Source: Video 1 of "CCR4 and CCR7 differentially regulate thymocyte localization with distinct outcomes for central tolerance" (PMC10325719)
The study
The authors use live mouse thymic slices, two-photon microscopy, flow cytometry and chemotaxis assays to test what the chemokine receptors CCR4 and CCR7 do in the positioning and self-tolerance of developing T cells.

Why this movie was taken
It is the 1.5 h time point of a synchronized positive selection assay. Thymocytes from OT-II+ Rag2−/− MHCII−/− mice, which have not been positively selected, were labelled with CellTracker Red CMTPX (red) and laid on a pCX-EGFP thymic slice (green, EGFP expressed ubiquitously), which has MHC-II and can positively select them. Single panel; printed labels and outlined surfaces mark medulla and cortex, drawn by hand from stromal cell morphology and EGFP intensity. Each frame is a maximum intensity projection through 40 µm (5 µm steps), 15 s apart, for about 15 min; the printed clock runs from 0:00:00 to 0:15:29. Printed scale bar 50 µm.

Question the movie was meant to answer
1.5 h after being added to the slice, where are the red thymocytes relative to the cortex and medulla, and how do they move over about 15 min?

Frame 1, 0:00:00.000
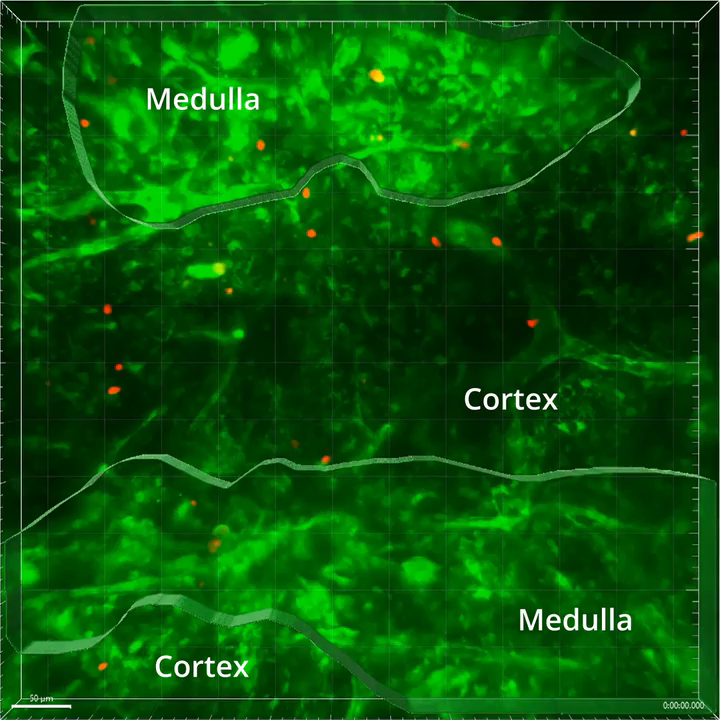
A thymic slice is serving as a selection niche. Its EGFP-expressing stroma is divided into a dim cortex and a brighter medulla with dense, broad cell bodies and processes. Normally, CD4+CD8+ thymocytes wander the cortex, scanning MHC on cortical epithelial cells. Weak TCR engagement rescues them (positive selection), and in other work they then gain chemokine receptors and move to the medulla, where epithelial and dendritic cells display self-antigens and make CCR4 and CCR7 ligands. The CMTPX-labelled OT-II thymocytes developed without MHC-II, so their class II-restricted TCR could not be positively selected; this slice finally supplies that signal. The experiment asks how soon selection changes where they go.

At 1.5 h the thymocytes have already entered the tissue as scattered single cells. More than half lie in cortex, several of them close to the medullary border, while a minority overlap the two medullary regions. That fits cells still largely at a preselection position, though entry by random wandering, or depth overlap in the 40 µm projection, could explain the medullary ones. Some cells are elongated, as crawling thymocytes often are, but others are round, and one frame cannot establish motility. CMTPX reports identity, not TCR signalling or receptor expression.

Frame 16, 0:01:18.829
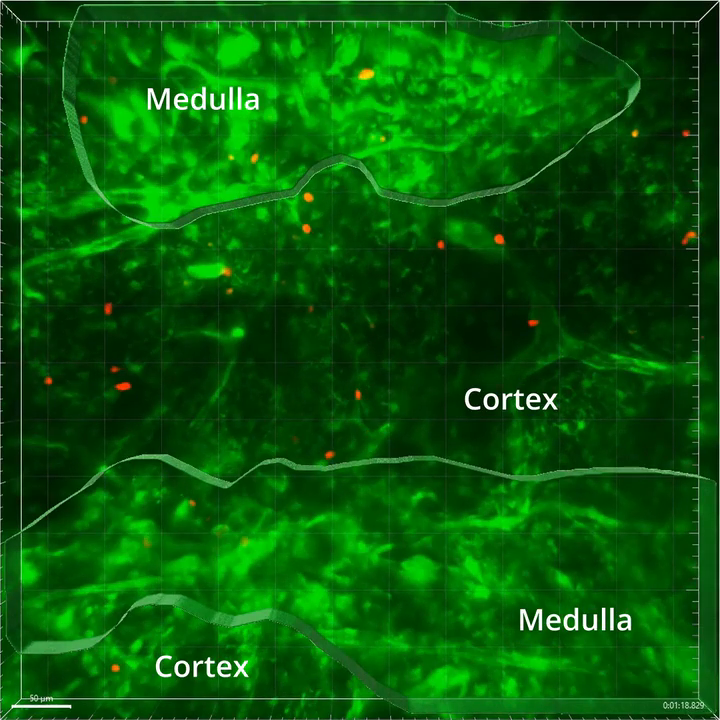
The thymocytes are crawling, each at its own pace and without a shared direction, which fits local scanning of cortical stroma better than a coordinated move to the medulla. The EGFP stroma holds its position, so these shifts are cell migration rather than slice drift. In about 79 s, many cells move roughly 3-6 µm, and the fastest, in medulla as well as cortex, cover 10-13 µm. One fast upper medullary cell heads toward the cortical border, not deeper in. Two cortical cells hardly move; they could be paused on a selecting MHC-II-bearing cell, unhealthy, or moving in depth.

Near the upper medulla, one cortical cell edges toward the border while its neighbour shifts slightly away. At the lower border, a cell edges back into cortex, and no tracked cell clearly crosses. A few cells brighten or fade, such as the mid-cortical one that sharpens, probably by moving through the imaged depth. In other work, preselection thymocytes wander at about 6-8 µm/min and speed up to 12-16 µm/min after selection [PMC4528182]; most cells here are at or below the slower pace, but this short interval cannot exclude weak attraction.

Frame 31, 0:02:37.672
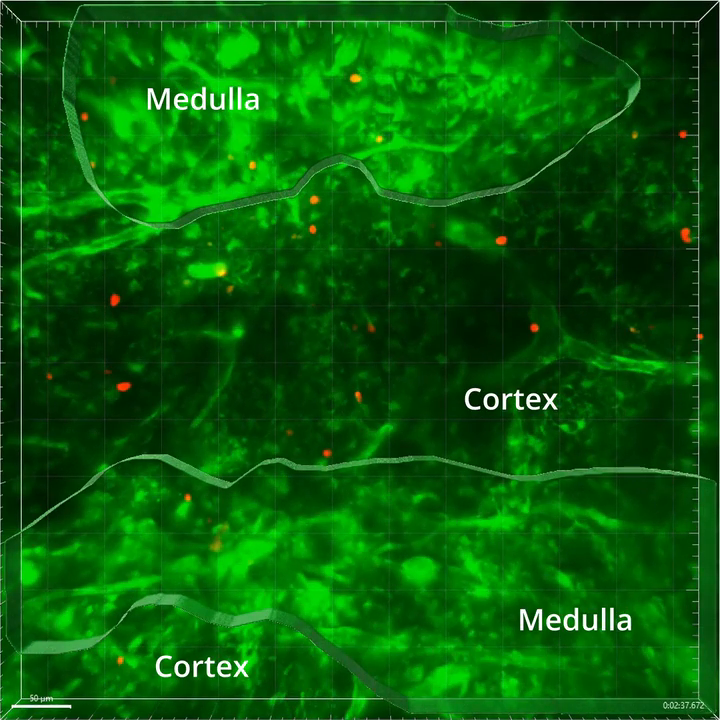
The thymocytes are still searching locally, with crawling and near-stationary cells side by side in the same cortex. One upper medullary cell travels about 9 µm within the medulla and one left-hand cortical cell about the same, near 7 µm/min; the medullary cell that was heading for the border moves another 6 µm that way. The elongated mid-cortical cell and the bright one to its left barely move. The first becomes more tapered in place, suggesting it is alive and anchored or probing; it may be held by stromal contact or TCR signalling, which in other work can slow thymocytes, but CMTPX cannot show this.

The two cells beneath the upper medulla shift about 5-6 µm sideways along the border, without entering, which weakens the hint of attraction from the earlier approach. One lower medullary cell moves toward cortex, while one in the lower cortex moves toward medulla. These opposing paths still favour unbiased wandering, and no clear crossing is seen. Several dim cells fade or appear, probably through depth, so they do not count as arrivals or departures.

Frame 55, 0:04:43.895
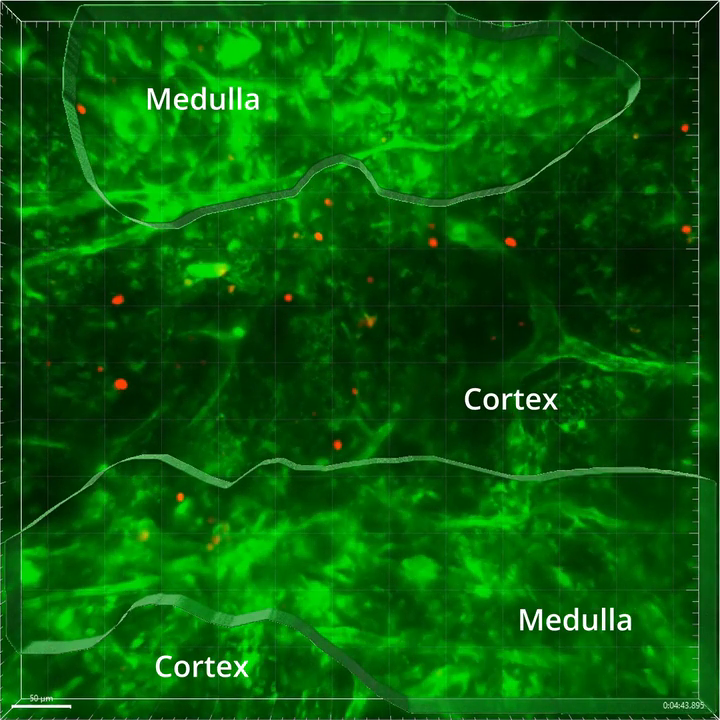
The thymocytes are still wandering through all three dimensions of the tissue, with no net move into medulla. Beneath the upper medulla, the two paired cells slide about 12 and 8 µm along and slightly away from the border. The cell just above the lower border moves about 11 µm back into cortex. At 4-6 µm/min, sampling local stroma remains likelier than chemokine-guided entry.

Much of the turnover is probably vertical. Two upper medullary cells fade with little sideways movement; the one heading for the cortical border fades after about another 9 µm, still well inside. A lower medullary cell flares and dims within two minutes and new cortical cells sharpen. The apparent medullary loss is therefore not evidence of exit, and lateral speeds underestimate true ones.

The two large left cortical cells stay put, one rounding up. In mid-cortex, a thymocyte overlaps a branched EGFP-bearing cell that becomes more distinct; contact, engulfment or chance overlap in the projection are all possible.

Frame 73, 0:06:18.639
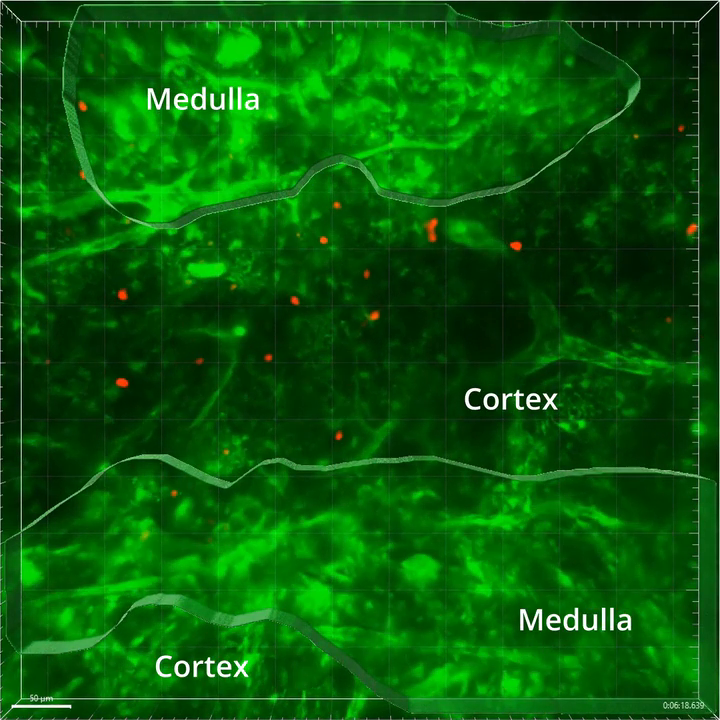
The thymocytes keep patrolling the cortex slowly, and none clearly enters medulla, so the distribution still looks preselection. Four upper cortical cells drift about 5-8 µm in 95 s (3-5 µm/min), roughly along the upper medullary border and slightly away from it. Others in the same cortex, including the upper of the two large left cells, move about 5-6 µm toward that medulla. The stroma does not move, so these are opposing crawls rather than tissue flow. The cell above the lower border retreats another 7-8 µm into cortex, again arguing against strong medullary attraction.

In mid-cortex, the thymocyte overlapping the branched EGFP-bearing cell becomes compact and moves about 6 µm as the branched signal fades. That makes engulfment less likely and fits a brief contact or overlap. Below the upper medulla, a second thymocyte brightens against another to form an elongated pair, perhaps by sharing one stromal partner.

Depth movement still shapes what is seen: one cortical cell brightens in place, while a medullary cell by the upper border appears and vanishes within about half a minute. The lower large left cortical cell remains nearly stationary.

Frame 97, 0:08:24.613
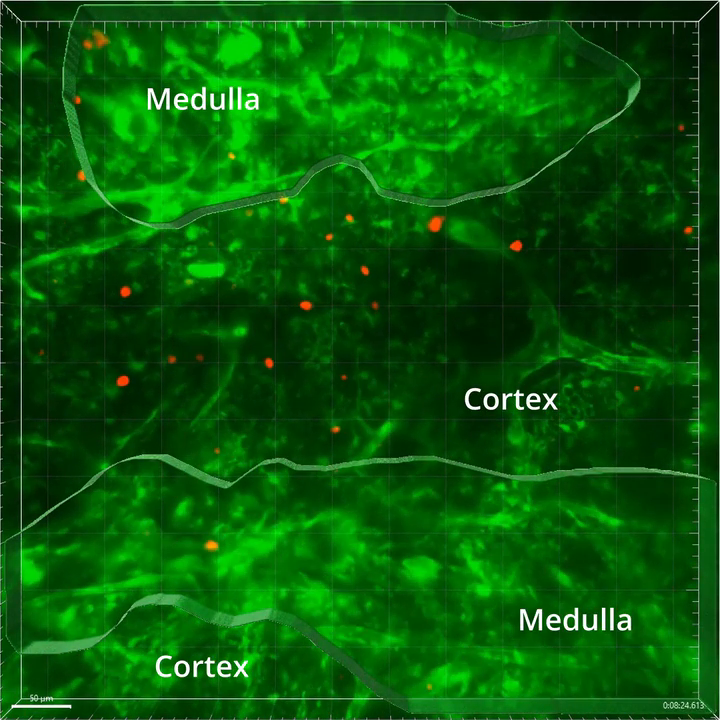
The thymocytes keep scanning slowly in three dimensions, and the signals brightening in medulla do not show chemokine-driven entry. A small one inside the upper medulla has sat in place since the start and only brightens. A lower medullary one flares where a cell flared earlier, and an irregular cluster at the left edge of the upper medulla comes up within about half a minute where a body has flickered repeatedly. Cells near the limit of the imaged depth explain these best. Another thymocyte appears just outside the upper border and slides along it. None has a visible path in from cortex, although entry from outside the volume remains possible.

Cells that can be followed still disagree in direction. Beneath the upper medulla, one thymocyte travels about 15 µm sideways and away from the border (7 µm/min), while its partner moves about 5 µm. Another mid-cortical cell dims while shifting about 8 µm toward that medulla. The cell above the lower border retreats a further 6 µm.

The elongated pair collapses into one compact body by about a minute into the interval, so it was either two overlapping cells or one cell rounding up; a shared stromal partner is unproven. The lower large left cortical cell remains nearly stationary, while the upper one creeps another 4 µm toward medulla.

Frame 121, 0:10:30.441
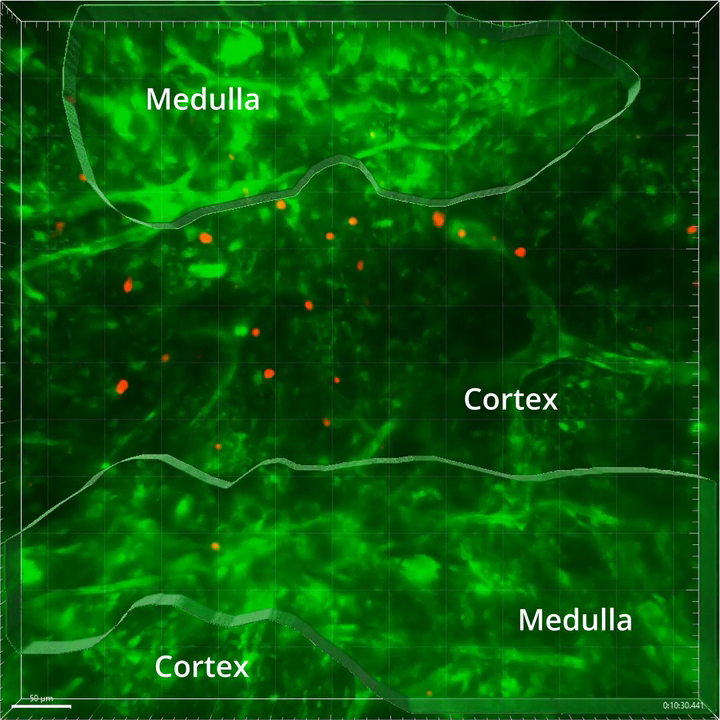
The thymocytes still scan the cortex slowly and in differing directions, but one faint cell may now be entering the medulla. It starts just outside the upper medullary border, reaches the line partway through, and ends slightly inside, about 18 µm in 126 s (8 µm/min). Early chemokine responsiveness could explain this, but so could a random crossing, and its dimness makes the track uncertain. At the left edge of the upper medulla, a cell that has been inside since the start slips outward about 5 µm, onto the border.

Other cells disagree: one mid-cortical thymocyte moves about 9 µm toward the lower medulla, while another near it retreats about 10 µm. The two large left cells elongate and shift about 5 µm, so they are not fixed.

A thymocyte brightens steadily in place beneath the upper medulla and another beside a rounded EGFP-bearing cell in mid-cortex, probably by rising through depth. A third, small signal appears over the broad EGFP-bearing cell below the upper medulla; contact or overlap are both possible. The cluster at the left edge of the upper medulla, by contrast, becomes compact, vanishes, returns and vanishes again, while a lower medullary cell also flickers, as cells at the edge of the imaged depth would.

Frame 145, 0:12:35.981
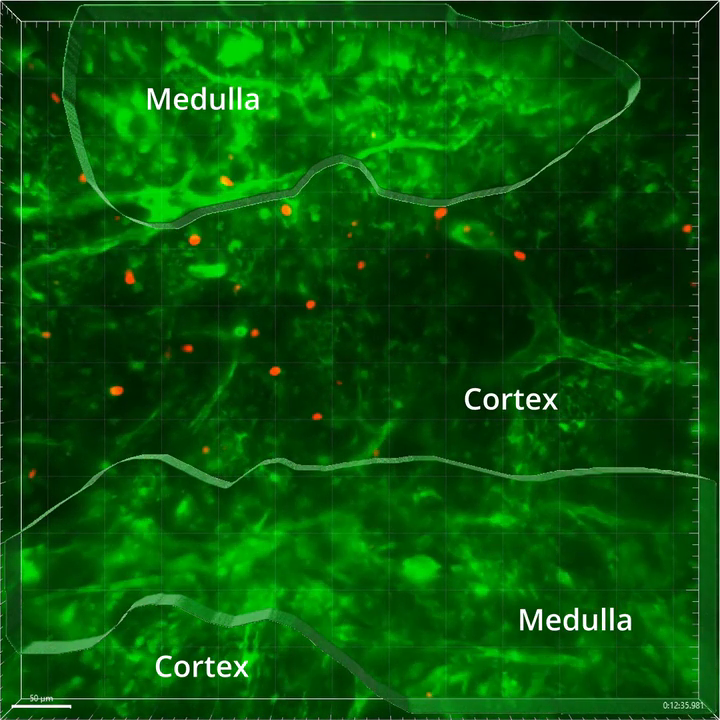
The thymocytes keep wandering without a shared direction, and the medullary edge is now crossed both ways. The faint cell that reached the upper medullary border brightens into a distinct body and crawls about 19 µm along that edge and slightly inward (9 µm/min). This strengthens the possible entry, though rising through depth could also explain its brightening, and one crossing does not show chemokine guidance. At the left edge of the same medulla, a cell that had been inside since the start passes beneath the drawn border, travels about 14 µm outward and stops about 9 µm into cortex. The edge is thus open to wandering cells in either direction, as far as a hand-drawn border can tell.

Other border cells disagree. One just outside retreats about 6 µm and another nears the border by about 5 µm.

Below the border, a cortical thymocyte stretches, bends and gains EGFP signal at one end before becoming compact again, about 10 µm away. It probably contacts an EGFP-bearing cell briefly, although overlap in depth is possible.

In left mid-cortex one thymocyte fades as its neighbour brightens, so they are separate cells. The lower medullary cell again disappears, returns and disappears, which does not indicate exit.

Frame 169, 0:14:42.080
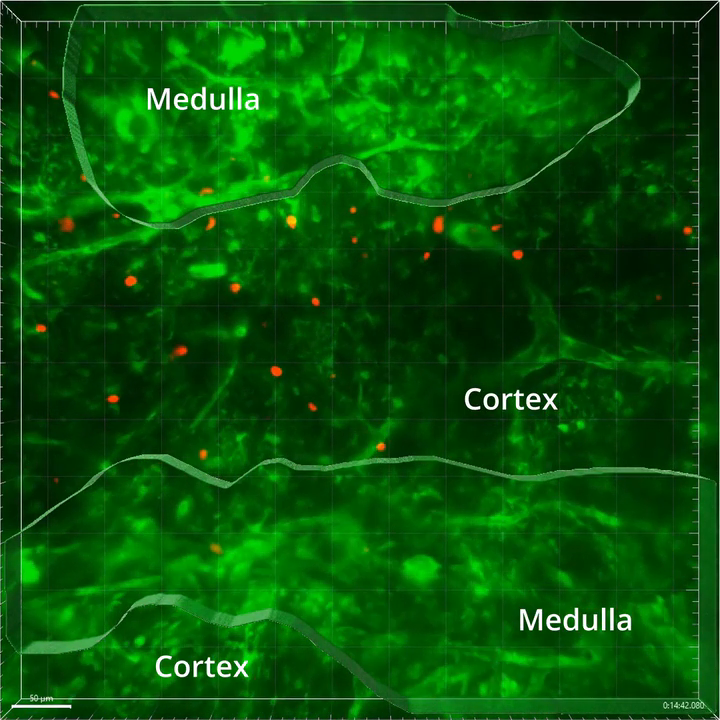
The thymocytes near the end of the movie as they began it, mostly wandering the cortex. Nearly 30 distinct cells lie there and only about three to five, mostly faint, overlap medulla, which fits selection not yet having redirected the population.

The apparent entrant stays inside the upper medulla but turns back, crawling about 19 µm along and toward the border (9 µm/min); it may be sampling the edge. The cell that left through the left edge stays outside. Just below the upper border, another thymocyte elongates and travels about 19 µm, mostly along the border and only about 7 µm nearer to it, without crossing, while its neighbour retreats about 10 µm and gains EGFP signal, perhaps through stromal contact or overlap. At the lower border, two cortical cells also move oppositely, by 4-7 µm. Some cells could be weakly attracted, but no shared bias appears.

The compact body beneath the upper medulla separates again into two cells that then realign, so two overlapping thymocytes now explain the earlier pair better than one cell rounding up.

A cortical thymocyte brightens in place while the one beside the rounded EGFP-bearing cell fades, probably through depth. The upper medullary cell that flashes briefly and the flickering lower one are not evidence of entry.

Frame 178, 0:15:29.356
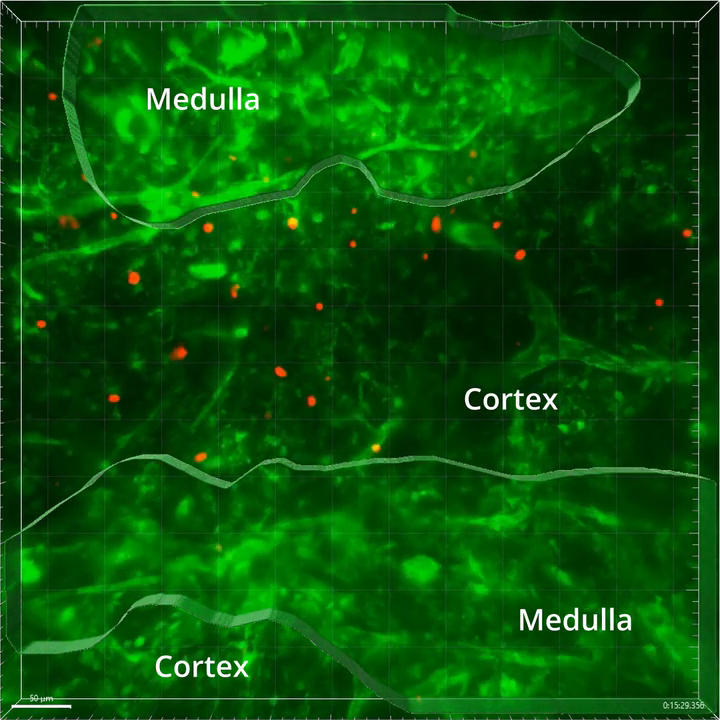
The thymocytes keep making short, undirected moves, so 1.5 h on a selecting slice has still not visibly shifted the population toward medulla. In these last 47 s, most cells that can be followed cover only 2-5 µm. The apparent entrant stays inside the upper medulla, sliding about 10 µm along the border while shrinking and dimming, probably as it leaves the imaged depth. The elongated cell just outside rounds up and slips about 5 µm back into cortex, so its earlier advance was not sustained. One cell at the lower border edges about 3 µm toward medulla, and another, much farther along that border, gains EGFP overlap, which could be stromal contact.

Faint cells appear in the upper medulla while the lower medullary one fades, and a right-hand cortical cell brightens nearly in place; depth movement explains these best. The whole movie fits local cortical scanning before strong medullary attraction, but it cannot show whether selection signalling or chemokine receptor expression has already begun.

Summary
The thymic slice gives OT-II thymocytes the MHC-II signal they lacked. Preselection thymocytes normally scan cortical stroma. In other work, selected cells speed up, gain CCR4 early and CCR7 later, and move to the medulla [PMC4528182], where self-antigens test them.

At 0:00 the thymocytes are already dispersed, mostly in cortex. Throughout, they crawl slowly, typically about 1-6 µm/min measured over a minute, with occasional bouts near 9 µm/min, while the stromal framework stays in place. Directions disagree: from 2:37 to 4:43, paired cells below the upper medulla slide along its border, and another retreats from the lower border. Much appearance and fading, including the flickering cluster at the left edge of the upper medulla, is probably movement through depth.

One faint cell possibly enters the upper medulla between 8:24 and 10:30, brightens there by 12:35, then turns back toward the border. Between about 10:30 and 11:30 another, medullary since the start, leaves through the left edge of the same region and stays outside. At 15:29 most visible cells remain cortical, so no population-wide shift toward medulla has occurred.

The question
The thymocytes lie mainly in cortex at 1.5 h, some close to the border, and move slowly without a shared bias toward medulla: cortical cells that could be tracked approach and leave the border about equally, and their average drift is near zero. The movie answers this partly. At 0:00, roughly eleven of 28 clear cells overlap medulla, which fills a little under half the field, so that frame alone shows only mild cortical enrichment. At 12:35 and 15:29 the bias is clearer: about 27-28 cortical cells against four to six medullary ones. Because much of the change is cells moving through depth, it is not evidence of mass exit. Bright medullary EGFP could hide dim thymocytes, and borders are hand-drawn. Most speeds fall at or below the 6-8 µm/min reported before selection, and well below the 12-16 µm/min after it [PMC4528182], though the projection hides vertical movement. Without 3D tracks or a non-selecting slice, the cause remains open.

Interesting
1. The upper of the two large left cortical cells makes about 30-35 µm of net progress toward the upper medulla by 15:29, while its lower neighbour wanders and ends within about 10 µm of its start. Slow directed migration beside local confinement is possible, but another cell moves about 50 µm away from the lower border just as persistently. I am fairly sure of the displacements, unsure of the cause. Calcium imaging with CCR4 or CCR7 loss would separate TCR-linked pausing from attraction.

2. From about 9:00 to 14:10 a small thymocyte signal overlies a broad, ring-like EGFP-bearing cell below the upper medulla, shifting about 15 µm across it before fading. Contact or passing above or below fits this drift better than engulfment, for which confidence is low. Finer z-steps with macrophage and apoptosis markers would test it.

3. One cell seems to enter the medulla and turn back along its edge, while another leaves it. The border may be crossed reversibly before selection takes hold, but two tracks in a projection are weak evidence. Longer 3D tracking of many cells, with and without receptor blockade, would show whether crossings become stable.

